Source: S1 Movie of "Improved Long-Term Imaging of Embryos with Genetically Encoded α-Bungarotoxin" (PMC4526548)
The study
The authors compare ways of keeping zebrafish embryos still for long time-lapse imaging: soaking in the anaesthetics tricaine and isoeugenol, or injecting α-bungarotoxin as protein or as mRNA. α-bungarotoxin is a snake toxin that binds and inactivates acetylcholine receptors. They score movement and health.

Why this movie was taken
It is a proof-of-principle test of the mRNA method. One embryo was injected at the 1-cell stage with 50 pg of α-bungarotoxin mRNA and filmed on an Olympus MVX10 microscope in a chamber at 28.5°C, in an agarose mount designed with a depression for the yolk and a graded ramp along which the tail can extend. Single greyscale view; no fluorescent marker is described. The clock (h:min:s) runs from 00:30:00 to 85:42:00, in time after fertilization. Frames are 40 s apart until 12 h, 80 s apart from 12 to 24 h, then 160 s apart, so apparent speed changes at 12 and 24 h. Playback is 30 frames per second. No scale bar; the fish line is not stated for this movie.

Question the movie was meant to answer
How does the injected embryo develop over the recording, and does it move or shift position, and if so when?

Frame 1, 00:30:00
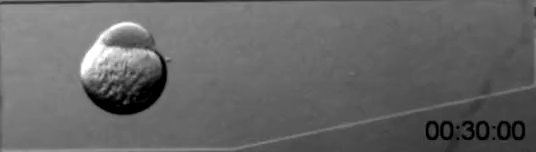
The zebrafish zygote is still a single cell, with its clear cytoplasm gathered into a blastodisc that sits as a smooth, undivided dome on the animal pole of a large granular yolk. After fertilization, cytoplasm normally streams out of the yolk toward this pole, and at 28.5°C the first cleavage comes at about 45 minutes; no furrow is visible here, which fits the 30-minute clock. No chorion is visible around the embryo, so it can presumably unfold freely along the ramp as its tail grows. A tiny projection on the yolk flank could be a little material leaking from the injection site, or simply debris.

The injected mRNA should be translated by the embryo's maternal ribosomes and shared among its daughter cells, which would secrete α-bungarotoxin. Its target does not matter yet: in normal embryos, spontaneous coiling starts only at about 17 hours, when motor neurons release acetylcholine onto nicotinic receptors on muscle. Toxin bound to those receptors should block contraction while leaving cleavage, gastrulation and axis extension intact. The experiment therefore asks whether enough toxin is present by then, how long it lasts, and whether development stays normal. Any movement before muscle forms must come from cell division, morphogenesis or passive shifting.

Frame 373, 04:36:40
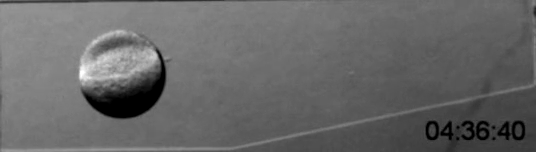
The embryo has gone from a single cell to early epiboly, close to the standard timetable for 28.5°C. The first cleavage furrow dents the top of the blastodisc at about 00:40 and has made two cells by 00:47, and the cap is a short row of large blastomeres by 01:10. Repeated cleavage then divides the same cytoplasm into ever smaller cells, so the cap is lumpy at 01:53, finely granular at 02:33 and almost smooth by 03:16.

After that, shape change dominates. The tall cell mound sinks onto the yolk and the embryo rounds into a sphere. By 04:36 the yolk appears to bulge up under a thinning blastoderm, whose margin has moved toward the vegetal pole, at roughly 30–40% epiboly. In other zebrafish work, deep cells intercalate radially as the blastoderm thins, while microtubules and actomyosin in the yolk syncytial layer help draw the margin down; these are not resolved here.

The injection has therefore caused no obvious delay, and the embryo has not drifted. The fleck beside the yolk stays put as the yolk reshapes, favouring debris over leakage.

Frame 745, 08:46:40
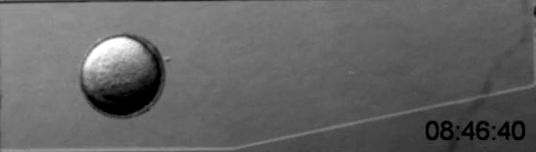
The embryo is gastrulating: its blastoderm spreads from roughly a third of the yolk to almost all of it. The advancing margin is near the equator at about 05:20–06:00, and a faint curved band along it at 06:00 is probably the germ ring, where mesendoderm cells normally begin to internalize. By 06:43 the blastoderm is a thin translucent layer over the yolk, and by 08:46 it rims nearly the whole circumference. That fits about 80–90% epiboly, close to the standard timetable.

The layer looks lopsided at 07:23, reaching farther down one flank than the other, and evens out by 08:46. Thickening on the dorsal side, where cells converge, could contribute, but the shift in the margin's tilt suggests that the embryo also rolled slightly in its depression, with its centre staying put. No muscle exists yet, so any roll is passive or driven by tissue movement and says nothing about the toxin. It does show that gastrulation is proceeding without obvious harm from the injected mRNA.

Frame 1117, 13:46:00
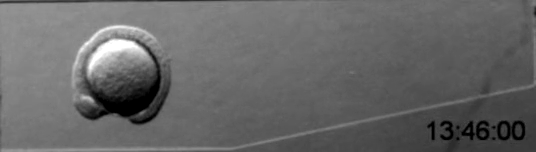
The embryo finishes gastrulation and builds its body axis. Blastopore closure is not resolved, but by 10:10 faint ridges run obliquely across the dorsal face, probably the axial midline or the edge of the neural plate. In zebrafish generally, convergence and extension by cell intercalation narrow and lengthen this tissue. By 10:50 the axis forms a raised arc around the yolk, and it keeps thickening. By 12:26 the head swells at one end, with a rounded lobe that is probably an optic primordium, and faint segmental texture in the trunk suggests somites. By 13:46 the tail bud bulges at the other end, facing the ramp. This fits mid-segmentation, on the standard timetable.

Between 10:10 and about 12:26 the ridges shift from the face to the rim, so the embryo rolls onto its side without its yolk travelling. This precedes normal coiling, so probably the growing axis changes its balance; the toxin could not prevent that and remains untested.

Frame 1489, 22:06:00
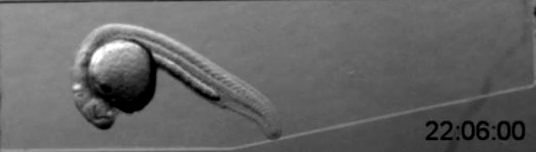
The embryo passes through the second half of segmentation: its tail bud grows out and lifts off the yolk, adding trunk and tail. The tail curls under until about 18:50, then unhooks and straightens until its tip meets the ramp by 20:39–22:06. In zebrafish generally, posterior progenitors feed this growth while swelling notochord cells, held in by their sheath, stiffen and straighten the axis. Somites form a chevron row, and the yolk draws out into a long yolk extension under the trunk. This fits about 22 hours, without obvious delay.

The embryo also rolls twice. It tips off its side between about 14:25 and 14:55, before normal coiling, so the changing weight of the tail probably causes it. It returns to profile between about 18:50 and 19:50, within the coiling period, but turns smoothly through every view as the tail unhooks, which fits a passive roll better than a jerk.

From about 17 hours, unparalysed embryos coil. Here, in views about seven minutes apart, posture progresses smoothly and no sideways bend appears, consistent with blocked receptors, though brief twitches could still fall between them.

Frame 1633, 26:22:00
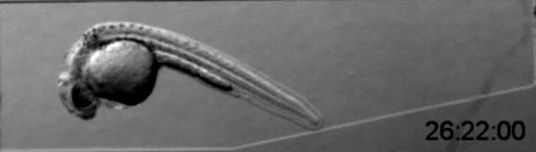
The embryo enters the pharyngula period and starts making melanin. The eye darkens from its rim inward: a dark crescent appears by about 23:00, is plain by 24:22 and fills most of the eye by 26:22, marking the retinal pigment epithelium. Dark specks gather behind the head from about 23:39 and spread as discrete spots along the back of the anterior trunk. These are melanophores, which are known to come from migrating neural crest. Onset near 24 hours matches the standard timetable, so injection has not visibly delayed these lineages.

The axis lengthens and straightens as well. The tail tip slides up the ramp, bordered by a clearer fin fold, while the head begins to lift off the yolk. Translucent tissue appearing under the anterior yolk from 24:22 is probably pericardium; a heartbeat cannot be judged.

The yolk hardly shifts and the posture changes only by growth. In other work, wild-type embryos still coil about 3–4 times in 30 seconds at 24–26 hours (PMC12646802), so the lack of any bend here strengthens the case for effective paralysis.

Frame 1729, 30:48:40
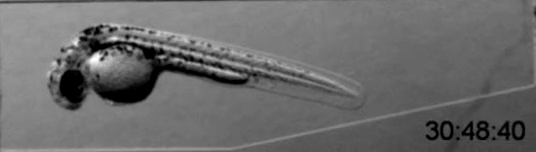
The embryo's neural crest is now producing a dispersing melanophore population. Pigmented cells multiply over the head and trunk flank and spread onto the yolk. One appears high on the anterior yolk at 27:15 and can be followed ventrally about a third of a yolk diameter by 30:48, while a second trails it. The widening gap between them favours active migration, although many other spots may simply be cells darkening in place. The retinal pigment epithelium makes the eye almost uniformly dark by about 29:15.

The body axis also straightens and lengthens. Head and tail both rise relative to a nearly stationary yolk, so this is unbending rather than rocking. The tail clears the ramp line, suggesting that internal growth and stiffness lift it, and its fin fold broadens.

Unparalysed embryos can normally swim in bursts when touched from about 27 hours, but sustained spontaneous swimming develops only at about 4–6 days (PMC4849578). This fish is not touched, so from now on a still posture is weaker evidence of block than it was during coiling. The change here is gradual and no bend appears, consistent with continuing paralysis and near-normal 30-hour development.

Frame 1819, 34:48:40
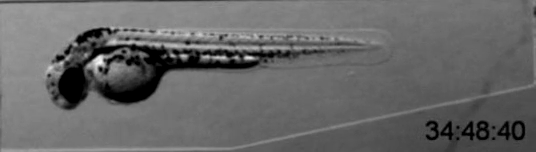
The embryo keeps straightening and lengthening its body axis while its melanophores organise into stripes. Trunk and tail swing up from a downward slope to almost horizontal while eye and yolk barely move, so the embryo opens the angle between head and trunk rather than rocking in its mount. The rise comes in two spells, about 30:50–31:55 and 32:35–33:40, separated by a near pause. Growth and notochord stiffening should act steadily, so the tail's fit or friction in the mount may set this rhythm. The tail behind the yolk extension lengthens by roughly 10%, so growth contributes.

Melanophores fill in rows along the back and the lower flank, the latter reaching farther into the tail. From about 33:28 dark patches interrupt the bright yolk extension, and pigmented cells spread lower on the yolk. Neural crest migration probably combines with darkening in place, since few cells can be followed individually.

Each spell unfolds smoothly over about an hour in the dorsoventral plane, whereas swimming bends the body sideways in a fraction of a second. No bend or lasting jump appears, consistent with continuing neuromuscular block, though single brief twitches could fall between exposures.

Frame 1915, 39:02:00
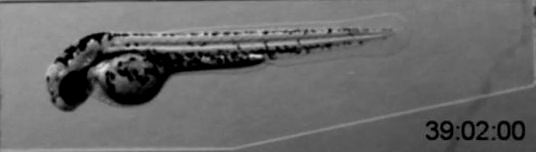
The embryo's melanophores spread and change shape. Those in an arc over the upper yolk shift ventrally and become elongated or merge into irregular patches, while others cover most of the bright gaps on the yolk extension. Between the lower and middle flank, thin dark lines appear from about 36:08 at roughly regular intervals. They are probably melanophores stretched along the grooves between muscle segments, a route neural crest-derived cells are known to use, though individual origins are not resolved.

Trunk and tail growth slows to a few percent, but the fin fold widens. The tail rises slowly as the anterior back and head sink slightly, so a small passive pitch now adds to the straightening. A translucent space widens beneath the anterior yolk, probably the pericardium; normal growth and mild fluid accumulation cannot be separated here.

No sideways bend or jump appears, consistent with lasting paralysis. Pigment pattern and fin growth advance in this still fish, suggesting that they need little muscle activity, although the completeness of the block is not measured.

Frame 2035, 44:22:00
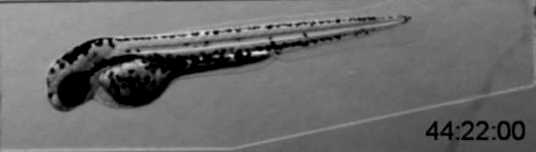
The embryo's melanophores cover more of the yolk while the heart region enlarges in front of it. Separate cells and bars become a nearly continuous sheet with branched edges over the lower and middle yolk, leaving mainly an upper strip pale. Melanophores are probably spreading their processes and moving ventrally, although tilting of the yolk could add to the darkening. Pigment also reaches the tail tip by about 41:42, and compact spots remain near the flank midline, where the lateral stripe normally forms.

The translucent space widens steadily and the yolk's anterior face becomes more slanted. That fits pericardial growth, but mild oedema remains possible. Tissue inside it varies from one exposure to the next about one and a half times as much as the trunk, as expected if a beating heart is caught at different phases. In other work heart muscle paces itself without nicotinic receptors, so the toxin should spare it. The back sinks while the yolk's lower surface barely moves, so the yolk probably flattens or is being consumed.

The tail lengthens by several percent and rises smoothly as the back settles, pointing to growth plus passive pitch. No sideways bend or jump is visible, so the embryo still appears paralysed at 44 hours.

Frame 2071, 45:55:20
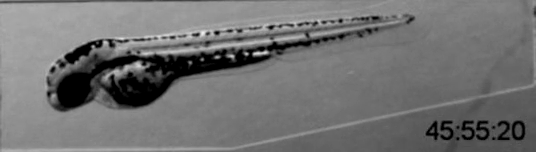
The embryo's melanophores are still filling in over the yolk, while the rest of the body changes little. On the yolk flank, the pale ring that surrounded one pigmented spot shrinks step by step until only a small pale patch remains, and an elongated dark cell or cluster on the anterior side broadens beside it. Gaps closing in place favour local spreading of cells or of pigment within them over long-range migration, though overlapping cells cannot be separated. The dense head cap and the dorsal stripe hold their pattern, so this remodelling is mostly local.

The tail tip advances by only about 1% of body length while the head stays put, which fits slow growth. The pericardial space is not clearly larger, so this interval does not strengthen the case for oedema. No bend or jump appears approaching 46 hours, consistent with continued paralysis.

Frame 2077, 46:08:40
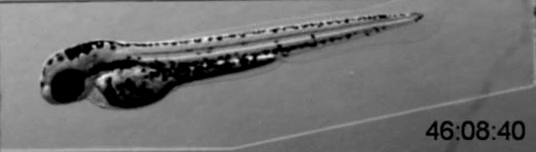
The embryo abruptly changes posture. In 13 minutes the head moves forward and up, the tail tip moves back and slightly up, and the trunk between them sinks. Its apparent length rises by about 4%, whereas the tail tip advanced only about 1% of body length in the previous hour and a half. That is far too fast for growth. The same dorsal-stripe melanophores keep their order but lie slightly farther apart, while the ramp is unchanged, so the fish has probably unbent or levelled out a body that was slightly curved or tilted out of view. The head-trunk angle opens too, and small changes in the pale gaps on the yolk and yolk extension suggest a slight roll rather than sudden pigment cell movement.

This is the first sharp break from gradual posture change. A weak contraction as toxin wanes could cause it, but so could passive release of a body pressed against its mount. With no bend caught and no rebound seen, it does not show that paralysis has ended.

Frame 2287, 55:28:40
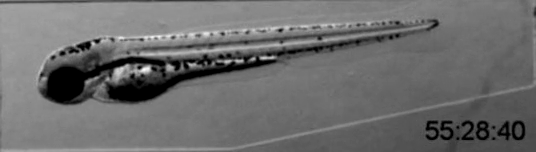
The embryo's melanophores now resolve into compact, separated stripes. The dark sheet retreats from the upper yolk, leaving a pale flank with a few lasting spots above a solid ventral band. Pale tissue also opens at the yolk-extension junction by 53:55. Cells on the head, back and tail look smaller too, so melanophores may retract processes or draw pigment inward as well as migrate ventrally. In other work, eye-driven pigment aggregation in light begins only at about 3 days, and at 2 days light instead spreads pigment (PMC3906139), which favours migration or cell shape change for the early clearing.

The yolk and its extension become slimmer, consistent with yolk consumption, while the body lengthens by about 5%, mostly after 49 hours. The pericardial space does not balloon, arguing against severe oedema, and the heart inside it varies between exposures about twice as much as the trunk, as a beating heart should.

After the sudden sag at 46:08, about a third of the drop in the anterior back is undone by 47:42, fastest in the first 13 minutes, while the tail dips. A recovery that starts fast and slows fits elastic resettling in the mount, though weak muscle activity is not excluded. Posture then changes gradually, without a visible bend, until the head begins to lift faster near 55 hours.

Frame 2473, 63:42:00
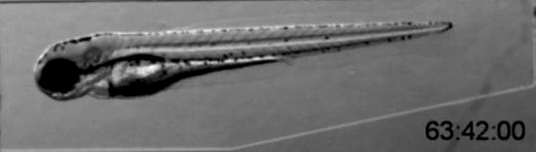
The larva-to-be is reshaping its head while the trunk elongates. Its head lifts by about a quarter of an eye's height and moves forward while the trunk hardly rises, so the angle between head and trunk opens further, with half the lift done by about 58 hours. Oblique bands of tissue extend beneath the eye, giving a fuller lower face by 63:42. These are probably pharyngeal arches and the developing lower jaw, whose cartilages normally form at this stage. The otic vesicle becomes clearer behind the eye. The body gains about 4–5% in length, mostly tailward, as the yolk keeps slimming.

The isolated melanophores on the upper yolk shrink or disappear by 63:42, and those above the yolk extension gather into a narrower row. Head patches shift toward the dorsal edge and look thinner, mostly by 58:22. Stripe consolidation and pigment aggregation fit, but a slight roll could contribute, especially on the head.

The tail tip dips only slightly, and the pericardial region stays compact. The lift is smooth, so it fits growth and unbending; no bend or jump is evident, and the 46-hour shift has not led to visible sustained movement. Brief twitches remain possible.

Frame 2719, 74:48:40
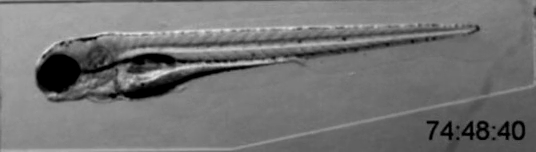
The fish reaches the early larval stage: its lower jaw grows forward as the viscera take over space from the yolk. The jaw forms a distinct shelf beneath the eye by 67:28, probably through growth of arch cartilage. By 74:48 its tip still lies about a fifth to a quarter of an eye's length behind the front of the eye. In standard staging the mouth protrudes just past the eye at about 72 hours, so the jaw may lag a little, or hang back without working jaw muscles.

The yolk slims, and grey tissue, perhaps gut, liver or swim bladder primordium, expands between its pale upper surface and the domed melanophore sheet above. Isolated melanophores above the yolk extension largely disappear, leaving cleaner stripes. The body lengthens by 6–7%.

Growth is steady until about 73 hours. Then, over the next hour and a half, trunk and tail slide tailward faster than growth while the head hardly follows, and at 74:09 the head tips up within 13 minutes by about a twentieth of an eye's height, then partly drops back. The slow part fits unbending, settling or slight roll. The small head movement is the first quick, partly reversing shift since 46 hours, so weak contraction is possible, but no bend is caught and recovered motility remains unproven.

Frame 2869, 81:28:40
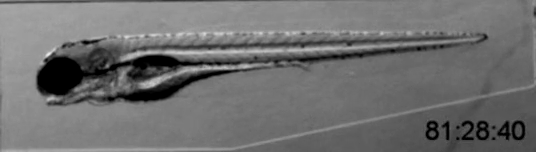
The larva keeps turning its remaining yolk into growing organs, then abruptly changes posture near the end. The bright yolk narrows, especially toward the head, while grey visceral tissue occupies more of the space beneath the domed melanophores. One isolated melanophore on the yolk flank joins the ventral sheet by about 78 hours, through local migration or because the sheet spreads around it. The lower jaw hardly advances and its tip stays behind the front of the eye. In other work flaccid paralysis leaves the lower jaw hanging open and alters the jaw joint (PMC5081689), so missing muscle force could contribute here, though gape cannot be measured in this view.

The body lengthens by only 1–2%. Until about 79:30 the fish slides slightly tailward with its pitch almost unchanged. Then small reversals begin: the tail dips and recovers around 79:55–80:09, and the whole fish moves headward by about half a percent of its length by 80:35. Between 81:02 and 81:15 the tail tip drops by about a fifth of an eye's height and the trunk drops less, while the eye hardly moves. This tail-down rotation, after hours of stability, is too abrupt for growth. Weak contractions as toxin wanes are increasingly plausible, but passive slipping remains possible, since no bend is caught.

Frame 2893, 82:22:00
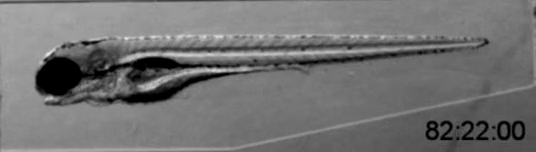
The larva's posture is still unstable after the abrupt tail-down shift, and it now makes smaller stepwise movements rather than drifting smoothly. Trunk and tail dip slightly by 81:42, partly recover and hold until about 82:08, then drop again within the next 13 minutes, for a total of roughly a tenth of an eye's height. The middle trunk drops almost as far as the tail tip while the eye hardly moves, so this is not a simple rigid pivot around the head. A slight roll or a small change in the head-trunk angle probably contributes.

The organs and melanophore stripes keep their arrangement, and body length changes by under 1%, so growth cannot explain the steps. Their recurrence within an hour, after a long stable period, makes weak muscle activity more plausible. New or unblocked acetylcholine receptors could permit it as the injected mRNA and its toxin decline. Still, no lateral bend is caught, and passive settling in the mount remains possible.

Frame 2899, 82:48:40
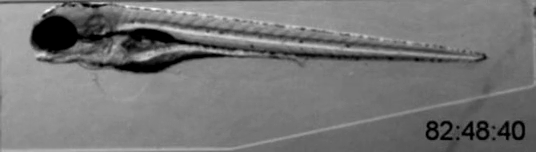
The larva now makes its largest shift so far and leaves its resting place, so the block at its muscles is probably failing. By 82:35 the tail has swung back up by about a quarter of an eye's height while the head stays nearly still. Within the next 13 minutes the head rises about one eye's height and the tail drops a little over half, tilting the body by roughly 8–9° about a point behind the yolk extension. A faint arc remains where the belly lay, probably the edge of its depression.

Body length changes by under 1% and the organs and stripes keep their arrangement, so the fish moves almost as a rigid unit. Passive settling would not readily reverse direction and then throw the head out of its seat, so muscle contraction, probably as toxin declines and functional receptors return, is now the better explanation. No bend is caught in progress, so sudden mechanical release is not excluded.

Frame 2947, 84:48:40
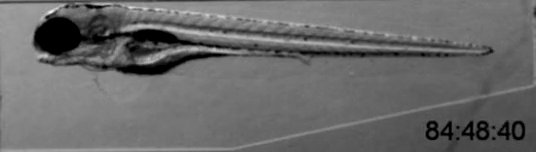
The larva stays out of its resting place and makes no large move for most of two hours, yet it is not quite still, and then it makes another small abrupt shift. Until about 84:35 it slides slowly tailward by about 1% of its length. Over this slide the trunk and tail dip and recover twice between 82:48 and 83:42, each time by about a twentieth of an eye's height, and change direction from one view to the next. The same points were several times steadier between 75 and 79 hours. The slide fits passive settling, but repeated reversals fit it poorly; small contractions, or a loosely held fish rocked by the medium, are likelier.

By 84:48 the tail has risen by roughly an eighth of an eye's height within 13 minutes while the eye barely moves. The yolk and the pale visceral tissue beneath the dark melanophore patch also change outline at this step, so a slight roll probably accompanies the tail lift.

These steps fit weak, intermittent contraction as receptors recover, though elastic release from the mount remains possible. There is no sign of sustained swimming, but that does not prove paralysis: even unblocked larvae at this age often rest between bouts. Body length rises by only about 1%, partly through growth or unbending, and the stripes and organs stay in order.

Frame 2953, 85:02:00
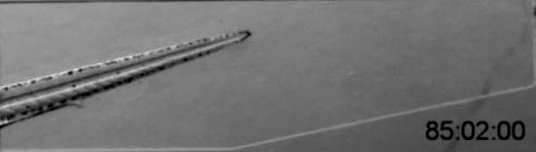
The larva has now travelled, most likely by swimming, which is the strongest evidence yet that its muscles again respond to motor neurons. Within 13 minutes it moves headfirst by about half a body length and rotates roughly 20° head-down, so head, yolk and anterior trunk leave the view and only the posterior body remains. The distance from vent to tail tip is essentially unchanged, so the fish has been displaced without foreshortening or tipping far out of plane.

The ramp and the faint arc left by the belly stay put, so the mount did not shift. Passive settling hardly explains such a long headward move, although a local current or handling cannot be fully excluded. The tail is straight here, as expected between brief bouts, so no stroke is caught.

Probably the toxin has declined as the injected mRNA decayed and the growing muscle added new receptors, but neither is measured. The straight tail with its ordered stripes looks healthy; the anterior organs can no longer be assessed.

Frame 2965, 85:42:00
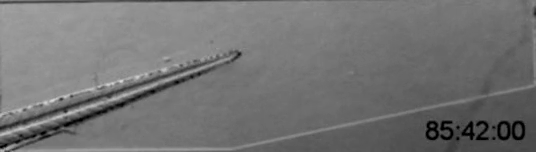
The larva keeps shifting position after its dash, which supports the reading that signalling from motor neurons to muscle is returning. By 85:15 the visible tail has moved headward by almost a tenth of the vent-to-tail-tip distance. By 85:28 it has dropped, its tip has moved back tailward and its slope has flattened by about 5°. By 85:42 the tail tip rises again while the vent hardly moves, restoring the steeper angle. Marks on the mount stay fixed and vent-to-tip length changes by only 1–2%, so the body swings almost rigidly, perhaps with slight roll.

Settling alone would not reverse direction like this, though a current acting on a now loosely held fish could. No tail stroke is caught.

Over the recording, then, development follows near-normal timing with little sign of harm, except a lower jaw that may lag slightly. Posture is mostly stable apart from passive rolls, the ambiguous shift at 46 hours and a small head movement at 74. Small reversals appear from about 80 hours, abrupt tail shifts from 81, and the fish escapes by 85. Loss of toxin is inferred, not measured; in other work, receptor-less paralysed zebrafish given receptors late do regain touch-evoked escape (PMC5431962).

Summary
The embryo builds a larva while injected mRNA presumably makes toxin that blocks acetylcholine receptors on its muscle. It is one cell at 00:30, divides into two by 00:47 and completes most of epiboly by 08:46. It forms an axis and somites by about 13:46, then extends its tail to the ramp by 20:39–22:06. From about 23–24 hours, retinal epithelium and neural crest-derived melanophores darken. Between 26 and 46 hours the trunk straightens and lifts off the ramp. The melanophores then spread over the yolk and later resolve into compact stripes by about 55–64 hours. Viscera replace the shrinking yolk and the lower jaw forms a shelf by 67 hours. From about 40 hours the heart region changes between exposures as a beating heart should.

Cell rearrangement, growth and probably notochord stiffening drive most of this, with no visible sign that muscle contraction is needed. Small reversals appear from about 80 hours, abrupt tail shifts from 81, and by 85:02 the larva has left its seat. Declining toxin and new receptors probably restore contraction, but neither was measured.

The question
The movie answers this partly. Development is close to the standard timetable and looks healthy for as long as the whole fish is visible, judging by 00:30, 26:22, 45:55 and 81:28, although the jaw may lag slightly. The embryo rolls at about 10–12 hours, at 14:25–14:55 and, smoothly, at 18:50–19:50. No bend shows in views about seven minutes apart between 17 and 22 hours, when normal embryos coil; this is the best evidence of block. Later stillness is weaker evidence, because untouched embryos swim little before about 4 days. One ambiguous posture shift comes at 46:08, and a small head movement at 74:09. The tail drops abruptly by about a fifth of an eye's height at 81:15, the body tilts out of its seat at 82:48, and by 85:02 it has moved half a body length; only the posterior body remains at 85:42. Swimming is probable, but no stroke is caught, and brief twitches between exposures could be missed. One fish without an uninjected control cannot prove the toxin's effect.

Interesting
1. Melanophores cover much of the yolk at 44–46 hours, then clear its upper flank by about 55 hours. They may migrate ventrally, retract processes or aggregate pigment. In other work, light disperses pigment at 2 days and eye-driven aggregation starts only near 3 days (PMC3906139), so migration or shape change is likelier early. Retreat is clear, though roll may exaggerate it; the mechanism is uncertain. Membrane-labelled melanophores, imaged under controlled lighting, would separate these.

2. The lower jaw grows into a shelf although the fish appears paralysed, yet from 72 to 81 hours its tip stays about a fifth to a quarter of an eye's length behind the front of the eye. Flaccid paralysis is known to leave the jaw hanging open and alter its joint (PMC5081689). Slow growth, gape and viewing angle cannot be separated here. Cartilage staining and live chondrocyte imaging in injected and control siblings would test this.

3. Posture shifts abruptly at 46:08 and about a third of the sag of the back is undone by 47:42, long before movement recurs. The fast-then-slow rebound leans toward elastic release from the mount, but incomplete block remains possible. Fast imaging, touch tests, muscle calcium imaging and labelled toxin to count free receptors, compared across mRNA doses, would distinguish them.

